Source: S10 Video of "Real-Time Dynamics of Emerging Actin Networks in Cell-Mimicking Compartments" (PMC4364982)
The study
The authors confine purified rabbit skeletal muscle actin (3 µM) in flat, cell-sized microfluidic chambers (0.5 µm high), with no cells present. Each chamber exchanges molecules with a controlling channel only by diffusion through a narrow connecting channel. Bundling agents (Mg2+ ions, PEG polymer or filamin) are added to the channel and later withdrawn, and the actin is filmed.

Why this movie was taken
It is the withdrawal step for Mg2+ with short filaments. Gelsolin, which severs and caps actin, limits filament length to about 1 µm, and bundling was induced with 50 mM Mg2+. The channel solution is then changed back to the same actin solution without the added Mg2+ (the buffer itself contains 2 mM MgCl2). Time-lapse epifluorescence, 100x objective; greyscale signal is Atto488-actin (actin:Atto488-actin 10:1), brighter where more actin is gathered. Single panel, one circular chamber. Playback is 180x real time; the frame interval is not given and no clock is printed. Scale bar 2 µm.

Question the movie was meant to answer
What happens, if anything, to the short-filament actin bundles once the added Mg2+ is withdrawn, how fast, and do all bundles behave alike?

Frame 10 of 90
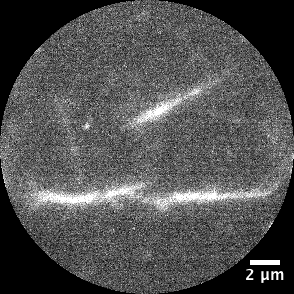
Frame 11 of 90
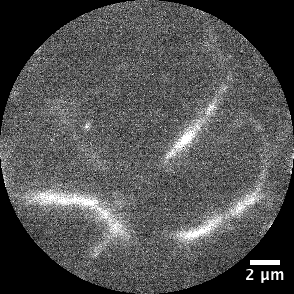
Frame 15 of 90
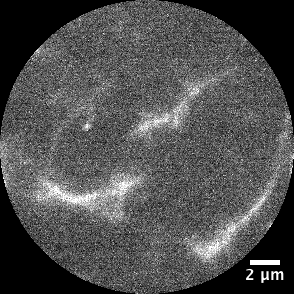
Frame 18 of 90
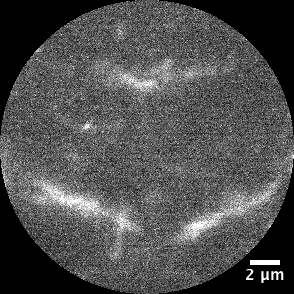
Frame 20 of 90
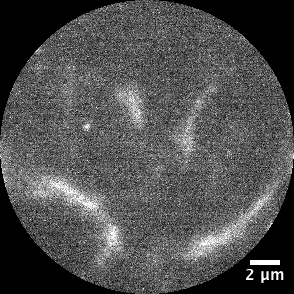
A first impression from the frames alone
A thick bundle becomes floppier than a single actin filament while staying continuous. The left fragment bends sharply over a micrometre or two in frame 11, forms a near right-angle zigzag in frame 28 and a hooked curve in frame 52, then straightens or changes shape without always breaking. A single actin filament has a persistence length of order 10 µm (established), and a coupled bundle should be stiffer. By inference, sliding at overlaps turns the bundle into a chain of short rods with soft joints. This would be a distinct cohesive but shear-soft state between solid bundle and dispersed filaments, perhaps like the fluid-like bundles reported for crosslinked short actin.

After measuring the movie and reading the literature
Loosening actin bundle bends; extreme floppiness unproven
In the one movie of its kind, a straight bundle of short actin filaments bends strongly after magnesium is withdrawn, but its sharpest bends keep nearly the same shape for about a minute, so they cannot show that the bundle is floppier than a single filament.

What holds the bends was not tested, and there is no second movie of short filaments losing Mg2+. All counts below come from one long bundle and its left fragment.

The bundle is a stack of roughly 1 µm filaments held together by Mg2+. After withdrawal it really does bend. It is straight to 5-8° per µm in 4 of 4 early frames and bends 15-27° in 5 of 5 frames from 5 to 9; the fragment reaches about 40°. Simulated straight rods give 6-8°. The bends are not dim gaps, though the corner of frame 11 is partly a fork. The structure also widens from 0.53 to 0.8-1.0 µm.

Face-value correlation lengths fall from about 660 µm to 49, 22 and 7.8 µm. Only the last lies below the textbook value for one filament, near 10 µm, and it comes from frames 21-30. There, one bend recurs in 9 of 9 traced frames and a second in 8 of 9. In frames 22-25 the shape is nearly frozen: 94-95% of the angle variance is static, and neighbouring frames are about 20 s apart. Over all nine frames the share is 69-81%, beyond simulated independent chains (95th percentile 14-25%). A frozen shape does not measure thermal stiffness.

Some results go against freezing. Frames 28 and 29 correlate at 0.24. Frames 27-30 fluctuate with an apparent 17-18 µm, which a 10 µm chain could give, and no long stiff stretch separates the bends. My earlier, larger fluctuation values came partly from an alignment step and are withdrawn. In frames 11-20, where the shape changes freely, 22 µm fits a true value of 10 or 30 µm but not 5. So the bundle is not shown to be softer than one filament, nor is that firmly excluded.

In other movies, long-filament links fall from 84-98 to 25-34 µm during withdrawal, but they are anchored and start bent. During Mg2+ addition, a short-filament bundle bent at one site scores 8.4 µm, so a kink alone can produce such a value.

The best account is loosening plus long-lived bends. The source already reports that Mg2+ loss lowers bundle rigidity in networks, says tension release was not seen in clusters, and prints these frames in Fig 3a. Fig 5d plots only brightness classes. What remains new is a measured softening in one short-filament bundle, well below the roughly 300 µm expected for uncoupled continuous filaments (inferred). Fast imaging of unpinned bundles at fixed Mg2+ would decide.

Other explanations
1. Cohesive shear-soft chain of short rods, softer than one filament (first reader). For: bends are not dimmer; face value 7.8 µm. If nearly all actin sits in the frame-1 bundles, ~30 filaments cross the long bundle (inference, saturated pixels), and uncoupled continuous filaments would give ~300 µm. Against: frozen shape in frames 22-25; frames 11-20 read above simulated 5 µm chains. About 15-20%.
2. Forks or overlapped sub-bundles read as bends. For: forks in frames 11-13, 16-19, 50-52. Against: no visible fork in 27-29. About 50% for frames 11 and 52.
3. Surface pinning. For: centroid steps 0.06-0.34 µm in frames 21-25; a neighbouring piece sits on a fixed bright spot in 23-33. Against: ends move up to 1.3 µm. About 45% as contributor; untested.
4. Slow internal friction holding a soft bundle's shape. Fits freezing and softening together; untested. About 25% as contributor.
5. Buckling by released tension. The authors state this was not seen for clusters. About 10%.
6. Tracing noise. Straight-rod simulations give 6-8°. About 3%.

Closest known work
Nearest: PMC4364982 (source, opened): Mg2+ loss lowers bundle rigidity in long-filament networks. Left as new: measured bending and a recurring bend shape in one short-filament bundle.
PMC4556452 (opened, passages): Mg2+ bundles on pillars; elasticity up 2-10 times on bundling; after rinsing, three clear cases returned to or below the original stiffness, the rest stayed stiffer. Differs: long anchored filaments, no kinks.
PMC5860748 (opened, passages): PEG bundles mostly follow worm-like chain bending; a few soften; inter-filament friction discussed. Differs: intact bundles.
PMC9479110 (opened, passages): short-filament fascin bundles are straighter than long-filament ones. Differs: crosslinker, no withdrawal.
PMC8662701 (not opened): AFM stiffness of actin bundles under ions and crowding.
Liquid-like crosslinked short-actin bundles (Weirich and colleagues) recalled only; two searches did not return them.

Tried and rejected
Correction to the first draft: its 44-84 µm fluctuation values and 83-90% static share used an arc-shift alignment that was not applied to the simulations. With matched treatment the aligned simulations reach 0.80 at most and the unaligned data give 25-30 µm and 0.69-0.81; 'stiffer than a 10 µm chain' is withdrawn.
Thermal reading of 7.8 µm: rejected for frames 22-25, open for 27-30. Bends as dim gaps: rejected. Noise-made bends: rejected. Bleaching or brightness loss: mean 97-106, steady. S4 early links already bend 17-30°/µm near nodes, so S4 is a weak control. Long-bundle simulations kept only 3-15 contours. Endpoints were hand-set. Frame 52 is one contour with a forked end; no stiffness claimed. First tracing script failed and was fixed.

